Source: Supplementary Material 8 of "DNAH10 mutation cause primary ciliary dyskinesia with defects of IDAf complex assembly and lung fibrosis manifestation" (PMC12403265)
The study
The authors examine motile airway cilia in people being investigated for primary ciliary dyskinesia who carry variants in DNAH10, and in Dnah10 knockout mice, compared with normal controls.

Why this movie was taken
It belongs to a set of high-speed recordings of ciliary beating. The text uses the same movie numbers for two comparisons: nasal mucosa from a girl with DNAH10 variants and from a normal person, and nasal cilia from knockout and wild-type mice. Airway organoids were also filmed. Which sample this is, and whether it is control or mutant, is not known. It is a single greyscale transmitted-light view with no fluorescent marker, label, printed clock or scale bar. For the mouse nasal tissue and organoids the methods give about 200 frames per second; the rate for the human recording is not stated, and the playback rate of this file may differ.

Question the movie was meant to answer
Do the cilia in this sample move, and if so, how fast and in what pattern?

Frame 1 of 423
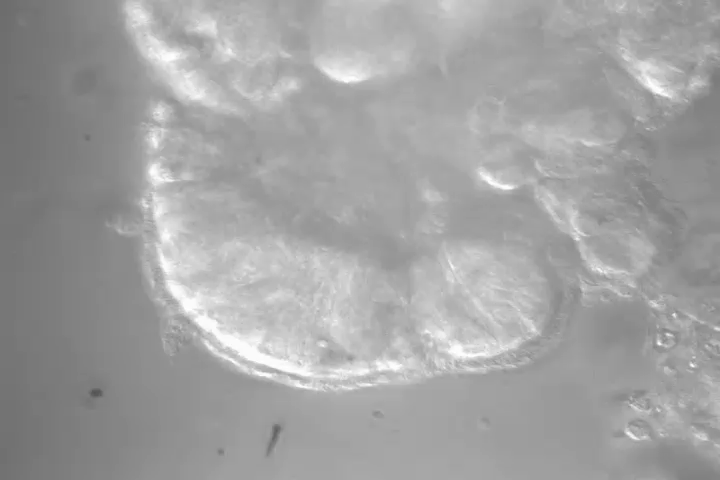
This is a piece of living epithelium, probably airway mucosa, rounded into lobes with its apical surface facing the fluid. Tall columnar cells appear to stand side by side, seen as faint striations running inward from the margin of the large lobe. Outside their bright apical border lies a thin, fairly continuous fringe, the likely ciliary layer; refraction at the curved edge may add to its brightness and doubled outline.

In healthy airway, each multiciliated cell carries hundreds of 9+2 cilia. Axonemal dyneins use ATP to slide neighbouring doublet microtubules, and structural links turn that sliding into bending. Outer arms largely set beat frequency, while inner arms shape the bend. DNAH10 is known as a heavy chain of the two-headed inner arm (I1/f), so its loss might alter waveform or coordination, slow the beat or stop it. The recording tests which of these, if any, applies here.

For now the tissue looks largely intact and the fringe is present, so cilia have probably formed. Small clumps cling to the fringe, perhaps mucus or shed material, and loose round cells lie beside the tissue, probably freed during sampling. One frame cannot separate beating from still cilia, nor mutant from control; drifting particles and changes in the fringe will be the evidence.

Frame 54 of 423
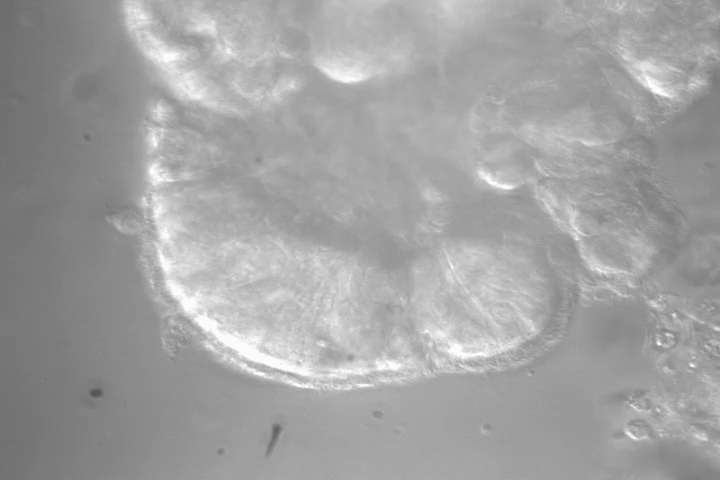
The cilia are beating, at least along the lower margins of both lobes. On the large lobe, the bright line of ciliary tips fades and re-forms about every 16 frames while the apical border beneath stays put. On the smaller lobe, a tuft stands out from the fringe around frames 34–38 and has folded flat by frames 42–46. Image compression repeats and refreshes detail, but that does not make a tuft rise and fold over still cells.

Fluid close to these cilia moves with them. A small particle just outside the smaller lobe's fringe travels along the epithelium toward that lobe's outer end, covering about one and a half fringe depths between frames 14 and 54. A larger particle farther out creeps only about a quarter as far, mostly away from the tissue. Fast flow near the surface that weakens with distance is what ciliary strokes should produce.

The upper clump is also worked: its free end swings away from the lower clump by roughly a third of the fringe's depth and stays there, while its base holds, probably by mucus or a remnant of cell contact. If capture was near 200 frames per second, this interval lasts about a quarter of a second and the clearest patch beats near 12 Hz; that rate is unconfirmed for this file.

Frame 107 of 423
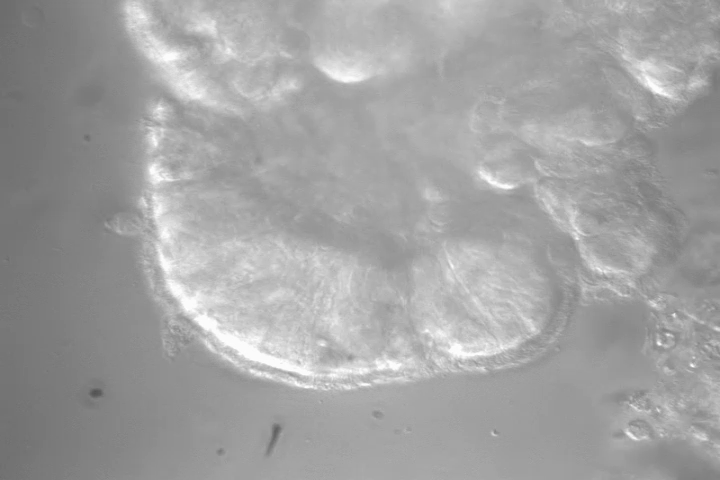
Ciliary transport continues along the smaller lobe. The particle just outside its fringe keeps travelling along the margin to the lobe's outer curve by about frame 94, without reversing. The larger particle farther out moves along and outward early in the interval, then nearly stalls. The near particle covers about twice the distance of the far one, so the drive still appears to lie at the ciliated surface.

The upper clump now swings back. Its free end, held tilted since the previous interval, returns between about frames 72 and 80 to where it started and then stays there, while its base never leaves the apical border. Together with the outward swing this makes one complete rocking movement, much slower than the strokes of the fringe; a soft tether loaded by cilia or by the current they drive would probably yield this way. The lower clump hardly changes.

Along the large lobe the line of ciliary tips still brightens and dims, less regularly than before. Since columnar cells and loose debris hold position, this is local ciliary motion and not whole-tissue movement. Motility does not identify the genotype, because losing an inner arm could alter the bend without stopping the cilia.

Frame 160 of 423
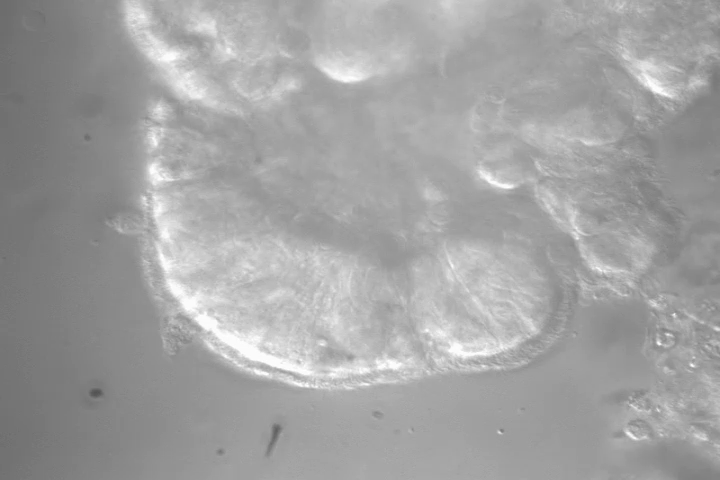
Single ciliary strokes can now be followed. At the lower margin of the smaller lobe, the line of tips breaks around frame 143, a small tuft projects into the fluid until about frame 152, and by frame 156 it has folded back into a smooth fringe. On the large lobe one patch brightens near frames 129, 145 and 160, a period of about 16 frames. Bending cilia explain both, because the columnar cells beneath stay still.

The upper clump rocks again, faster than before: its free end swings out by about frame 137 and back by about frame 147. It stays anchored, so cilia or their current load it without clearing it. A speck lying beside its free end early in the interval moves away, outward and toward the lower clump, by about one fringe depth. It may have been shed from the clump, or only come into focus there.

Farther from the tissue, the larger particle resumes its slow movement past the smaller lobe, and one nearer the large lobe moves the same way by somewhat less. A third appears closer to the smaller lobe and goes farther. All head along the lobes toward the smaller one's outer end, the direction of the earlier surface transport, so a distant ciliary current is the likelier cause, although settling could add to it.

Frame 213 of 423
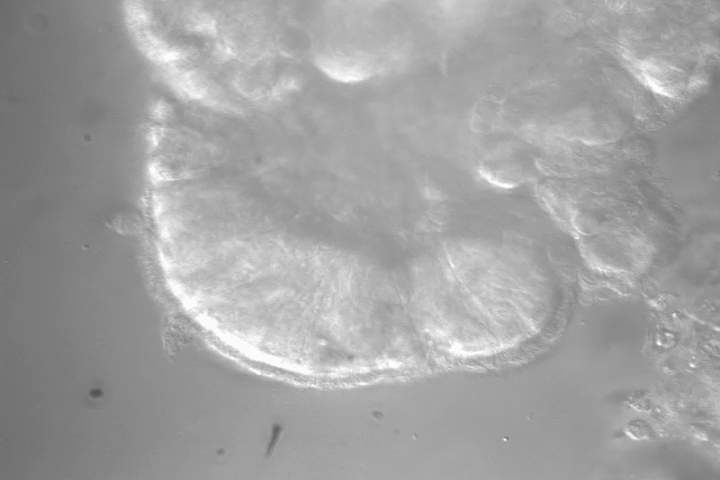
The cilia keep beating, and the attached material keeps responding. The same patch on the large lobe brightens near frames 174, 194 and 207, a little less evenly than before, while cells beneath it stay still. The upper clump's free end swings out to about frame 200 and returns by frame 213. Seen only at the start and end of the interval it seems unchanged, yet it has gone through a full rocking movement on its fixed base. The lower clump barely moves, so it is probably more broadly attached.

The fluid beyond the lobes still drifts. The larger particle, a fainter one beside it and one nearer the large lobe all move obliquely, partly along the tissue and partly away from it, by roughly the same amount and without visible reversal. Last interval's difference between them has not persisted. Such even motion well outside the fringe could be the far part of a ciliary current, but bulk settling in the chamber would look similar at this distance.

Neither clump is carried along the apical border. The strokes move fluid and load the clumps, but here they do not break the attachment; this alone does not show a weak or abnormal stroke.

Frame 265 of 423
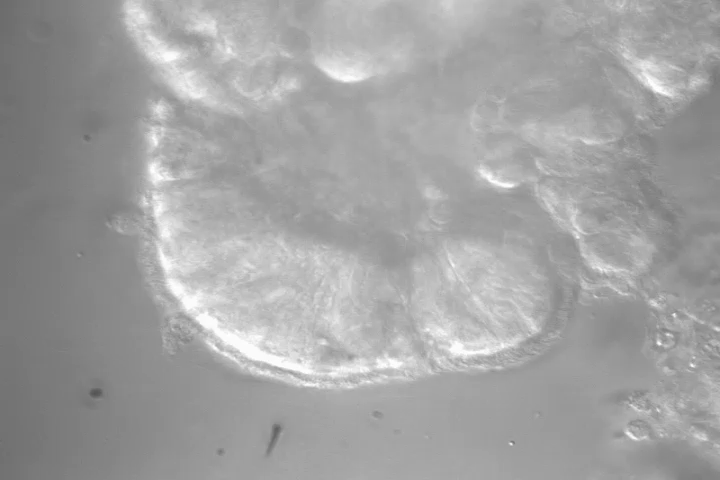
Ciliary activity shows most clearly on the large lobe. The line of tips on its lower flank dims over a short stretch around frames 222–232 and has largely re-formed by frame 240, as if neighbouring cilia bent out of line and then back in turn. Close by, the most regular patch brightens near frames 223, 240 and 255, again about 16 frames apart.

The upper clump makes a large, fast swing: its free end moves away from the lower clump by roughly a third of the fringe's depth, is farthest over at about frame 237, and returns by about frame 255. Its base remains fixed, so the load on it is considerable but does not clear it.

The particles no longer share one course. Those beyond the lower margins travel mainly along the tissue toward the smaller lobe, and the one just off the large lobe goes farthest, about half as far again as the others. The speck on the large lobe's flank instead creeps outward and toward the lower clump. A single chamber current would not send tracers in such different directions; flow shaped by a curved, beating surface could, although particles at different depths or settling around the tissue may contribute. The stroke's exact shape, and so its relation to DNAH10, is still not resolved.

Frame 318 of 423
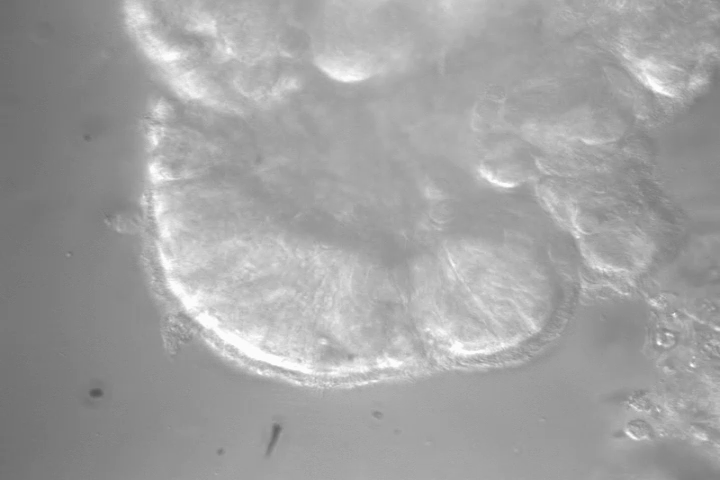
The cilia of the large lobe's lower margin switch between two appearances as they beat. Their tips form a smooth line around frames 297–306, then a ragged tuft stands out into the fluid by frames 309–315, while the apical border stays fixed. Groups of cilia folding together and then rising again would produce this. A nearby patch meanwhile repeats near frames 271, 287 and 302, keeping its period of about 16 frames.

The upper clump only rocks slightly in this interval, and both clumps remain tethered, so the strokes still do not clear them.

The distant fluid spreads slowly on two sides. The speck off the large lobe's flank moves almost straight outward, while the particles beyond the lower margin creep outward by less; the brightest also fades, probably as it leaves the focal plane. The particle near the large lobe has largely stopped its travel along the tissue. Beating continues at the surface, so this change does not mean the cilia have stopped. It may reflect irregular ciliary flow, depth, or settling fluid parted by the tissue, and these far tracers are poor reporters of stroke strength. Motility is clear, but the bend of single cilia, where an inner-arm defect might show, is not.

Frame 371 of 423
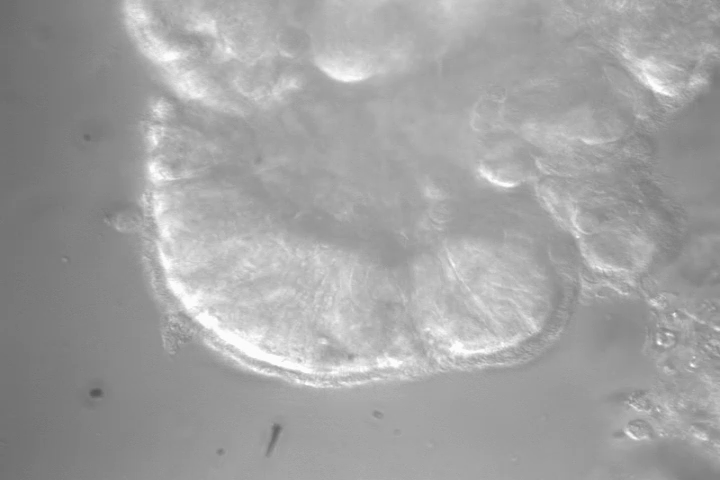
The cilia continue to stroke while the fluid farther out creeps unevenly. On the smaller lobe's lower margin a tuft rises out of the fringe around frames 334–336 and is flat again by about frame 340, a brief movement at the site of earlier tufts. On the large lobe the regular patch brightens near frames 348 and 365; other stretches of fringe change more slowly. Beating therefore persists, but neighbouring regions do not share one rhythm.

The upper clump keeps its base on the apical border and rocks through smaller, irregular movements, with its free end shifting back and forth by less than in its earlier large swing. It is probably soft mucus or a cell remnant pushed by several groups of cilia that are not in step, although passive yielding to the current would look similar.

The speck off the flank barely moves at first, drifts slightly along the flank, then shifts outward late in the interval. Beyond the lower margin one particle moves farther from the tissue while its neighbour moves much less. Such patchy motion well outside the fringe may come from uneven ciliary flow, settling or different depths, and does not argue against beating at the surface. Genotype remains open.

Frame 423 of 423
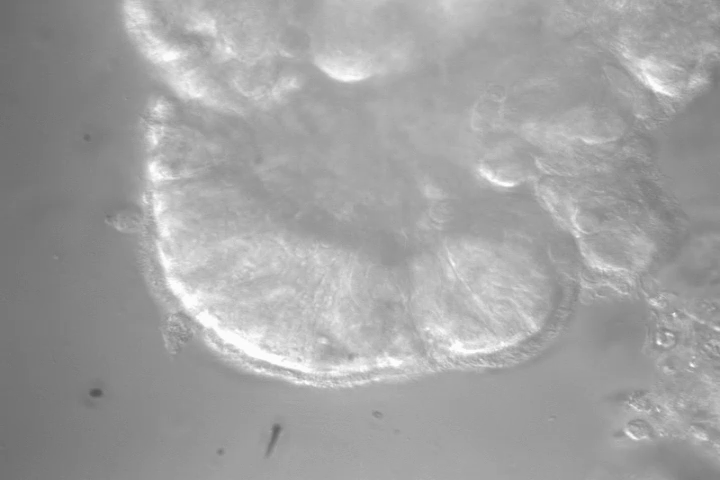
The cilia are still beating as the recording ends. On the large lobe's lower flank the line of tips is bright around frames 379–385, dims by frames 388–397, re-forms by about frame 403 and begins to dim again near frame 418. The apical border beneath does not follow these changes, so the movement belongs to the cilia.

The attached material responds but is not cleared. The upper clump's free end swings back toward the lower clump by about frame 378 and then away again in small steps. The lower clump, almost still until now, puts out a thin tail around frames 395–412 that has largely withdrawn by the end, probably a strand of mucus moved by the fluid.

Farther out, the speck off the flank moves outward by more than half the fringe's depth. Two particles beyond the lower margin each move by about half of it, while the one nearest the large lobe barely moves. If the fringe is one cilium deep (about 6 µm) and capture was near 200 frames per second, the speck's speed is roughly 15 µm per second, slow for fluid at ciliary tips but measured well away from them. Motility is established; beat frequency in hertz needs the true frame rate, and the stroke is not resolved finely enough to show an inner-arm defect.

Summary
This is probably airway mucosa: columnar cells bear a ciliary fringe facing the fluid. In healthy airway, ATP-driven dyneins slide neighbouring doublet microtubules, structural links convert sliding into bending, and coordinated strokes carry fluid and mucus along the surface. Inner arms help shape the bend.

The cilia beat throughout, about 2 s if capture was 200 frames per second (not confirmed for this file). Along the lower margins of both lobes, the line of tips repeatedly fades and re-forms, and small tufts rise and fold (clearest at frames 34–46, 143–156 and 334–340). A particle just outside the smaller lobe's fringe was carried along the surface (frames 14–94), two to four times as far as a particle farther out in the same time. More distant particles drifted slowly, first mostly along the lobes toward the smaller one and outward, later (frames 265–423) mainly outward on two sides. The upper clump rocked on a fixed base and the lower one hardly moved; neither was cleared. The tissue itself crept inward by only about a fifth of the fringe's depth.

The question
Yes, the cilia move. The best-resolved patch, on the large lobe's lower flank, repeats about every 16 frames for much of the movie; other stretches repeat about every 26–34 frames. At 200 frames per second that would be about 12 Hz and 6–8 Hz, around the mean of 10.1 Hz reported for healthy children's nasal cilia (PMC7545929), but at another capture rate the values would scale with it. Compression holds parts of the image between updates and may hide some strokes. The pattern is uneven: cilia within about half a fringe depth move together, but that agreement is mostly lost over one full depth, and no steady wave along the margin could be measured. The bend of single cilia is not resolved, so neither an inner-arm waveform defect nor genotype can be inferred. A companion recording, apparently from the same microscope (shared dust marks), shows only a small, quick flicker at its tissue margin; without both frame rates, the two frequencies cannot be compared.

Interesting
First, the upper clump rocks irregularly: a long swing (out by frame 36, back by 80), then faster ones (out by 137, 200 and 237, returning each time). This is mostly slower than the fringe's beat, so it may sum the pushes of several unsynchronised groups of cilia, or yield to the current. Confidence is high for rocking, low for its cause; raw frames before and after ATP depletion would test it.

Second, fluid moves much faster close to the smaller lobe's fringe than farther out (frames 14–94). This fits ciliary drive better than settling. Confidence is moderate, since only one near particle was followed; bead tracking at several heights, with immobilised cilia as a control, would test it.

Third, neighbouring stretches differ about twofold in beat period. This could reflect real differences between cells, damage from sampling, or strokes lost to compression. Healthy samples can also contain dyskinetic edges (PMC7545929). Confidence is low to moderate; uncompressed video at a known rate, measured cell by cell, would show whether the difference is real.

